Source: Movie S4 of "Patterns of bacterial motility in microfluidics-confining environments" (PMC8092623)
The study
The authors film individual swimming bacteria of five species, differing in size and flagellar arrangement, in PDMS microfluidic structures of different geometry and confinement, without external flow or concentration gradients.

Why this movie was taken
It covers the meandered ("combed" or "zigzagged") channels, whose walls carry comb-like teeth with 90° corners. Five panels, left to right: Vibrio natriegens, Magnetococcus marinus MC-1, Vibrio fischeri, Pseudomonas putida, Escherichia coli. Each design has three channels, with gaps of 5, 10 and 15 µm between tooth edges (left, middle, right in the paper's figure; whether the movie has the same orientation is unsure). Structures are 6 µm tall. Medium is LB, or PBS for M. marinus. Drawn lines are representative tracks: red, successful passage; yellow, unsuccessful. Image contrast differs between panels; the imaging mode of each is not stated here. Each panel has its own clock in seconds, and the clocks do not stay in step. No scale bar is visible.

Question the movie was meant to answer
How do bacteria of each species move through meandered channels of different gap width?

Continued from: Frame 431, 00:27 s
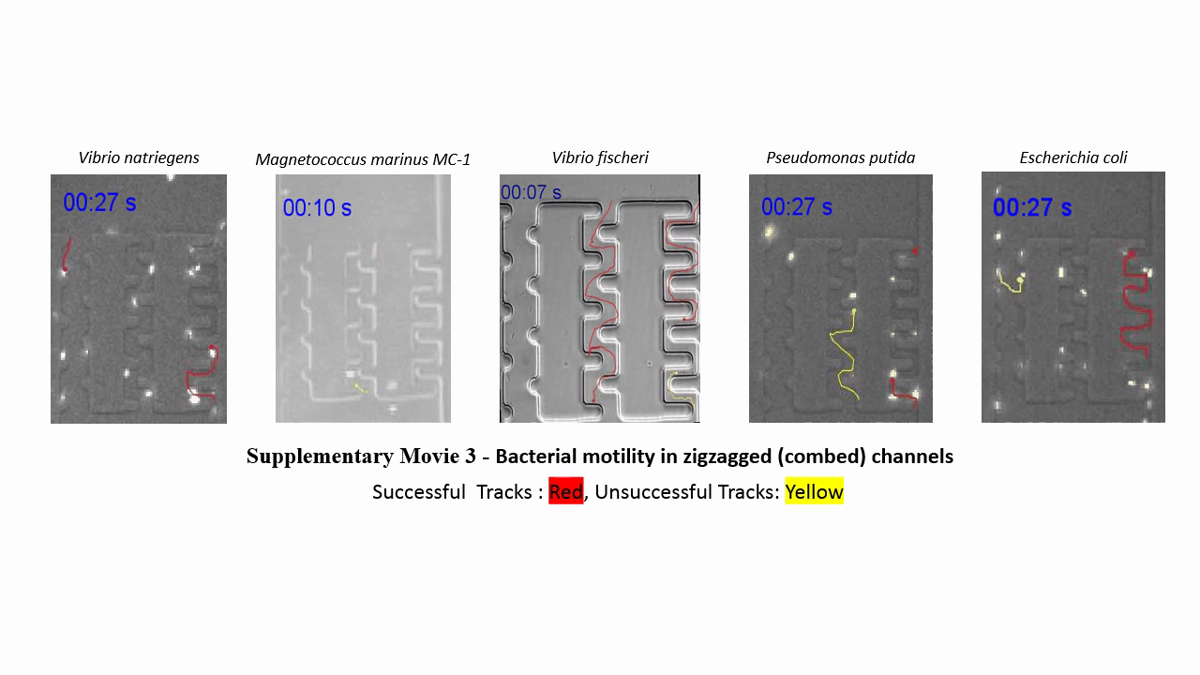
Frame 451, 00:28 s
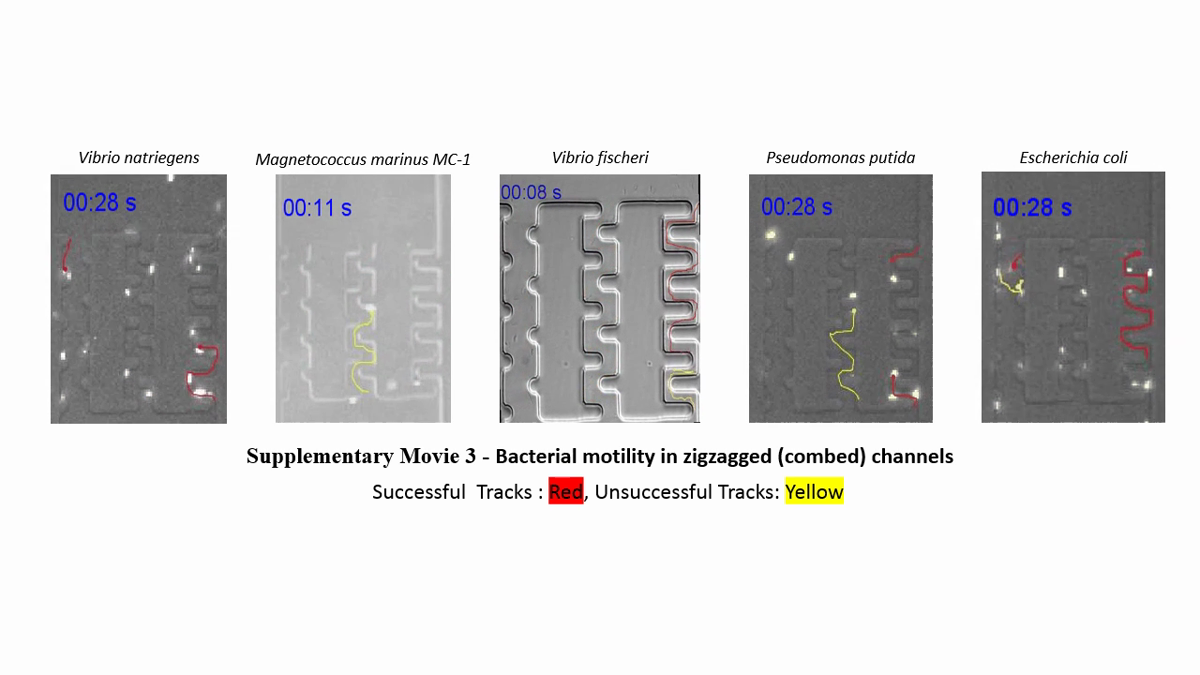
A P. putida cell now slides along a tooth instead of stalling against it. The successful cell at the upper end of the rightmost channel passes the first tooth to the opposite side and swims down to a parked neighbour at a tooth below, with its track trailing behind, so its thrust probably points mostly along the wall. The successful cell at the lower end barely climbs, and the failing middle-channel cell stays stopped, so surface holding still varies between cells in one device.

In V. natriegens, the successful rightmost cell leaves its stall and creeps back across the channel along the next tooth, repeating its slow pause-and-cross pattern, while a second cell starts up the same wall behind it. In the leftmost channel, one of the two cells at the wall edges away from the other.

E. coli begins a second successful run as a cell parked for many seconds at the upper teeth of the leftmost channel swims off. Close by, the failing cell doubles back down its own path, so reorientation as well as wall drag may be costing it progress. The rightmost cell gains little near the upper end.

M. marinus and V. fischeri are replaying earlier runs.

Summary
Each bacterium drives itself with flagellar motors, and walls can guide it, turn it or hold it. Cells travelled both ways with no imposed flow, consistent with self-propulsion. *M. marinus* usually turned corners quickly but paused for up to about a second in outer recesses, and it often turned back: one cell retraced every bend to its entrance (4–8 s), and one middle-channel cell reversed twice, left, and re-entered (8–12 s). *V. fischeri* crossed the leftmost channel in both directions by 5 s, reached the middle channel's lower teeth by 8 s and the rightmost channel's lower teeth by about 10 s. Its failing cells looped back, shuttled between walls or stalled beside a tooth. *P. putida*, *V. natriegens* and *E. coli* alternated slow runs with long wall holds. The failing *P. putida* cell left one recess near 13 s and stopped again by 16 s. The tracked *V. natriegens* cell was held from about 5 s; its drawn retreat at 21 s has no visible moving cell. Another began a slow successful run at 16–17 s. One *E. coli* cell crept bend by bend from 2 to 28 s, with others behind it on the same route. *V. fischeri* replayed from about 10 s and *M. marinus* from about 15 s.

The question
The movie answers this partly. It shows modes of movement: fast cornering with frequent reversals in *M. marinus* (6, 8, 12 s), weaving and wall-following in *V. fischeri* (6 s), and slow pause-and-cross passage in *E. coli* (14, 23, 28 s). *P. putida* (14, 23 s) and *V. natriegens* (6, 14, 28 s) show prolonged holds between short runs. Open and closely meshed channels were both entered, with nearly straight paths in the leftmost channel and repeated U-turns in the rightmost. It does not give the effect of gap width or a success rate, because orientation is unsure, tracks are selected and few, and scale is missing; one *M. marinus* cell was even drawn as both a success and a failure. Clocks may not run in real time, so speeds cannot be ranked. The paper's supplement reports *M. marinus* as the least successful in combs and *V. natriegens* as trapped at corners of the middle design, which fits the reversals and the long hold seen here.

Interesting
Wall arrest was reversible. A *V. natriegens* cell motionless in the middle channel for about 20 s slid away near 21 s, another left its tooth after about four seconds, and *P. putida* cells left recesses near 7 and 13 s. I am confident about these releases but not their cause; motor reversal or a small turn could do it. Imaging labelled flagella, or comparing smooth-swimming mutants, would test this.

An *E. coli* cell kept advancing for about 26 s despite the species' known tumbling, and at least one more, parked until about 12 s, then took the same zigzag path. Meshed teeth may limit backtracking and impose one route, but successes were selected, so confidence is moderate. Tracking every entering cell, with wild-type and non-tumbling strains, would test it.

*M. marinus* lost passages by turning round while still swimming. Free MC-1 cells reorient within milliseconds (PMC7010408), so active reorientation is plausible, as is wall deflection. I am confident that cells turned, and unsure how. High-speed imaging under controlled magnetic fields could separate these and test for magnetic steering.

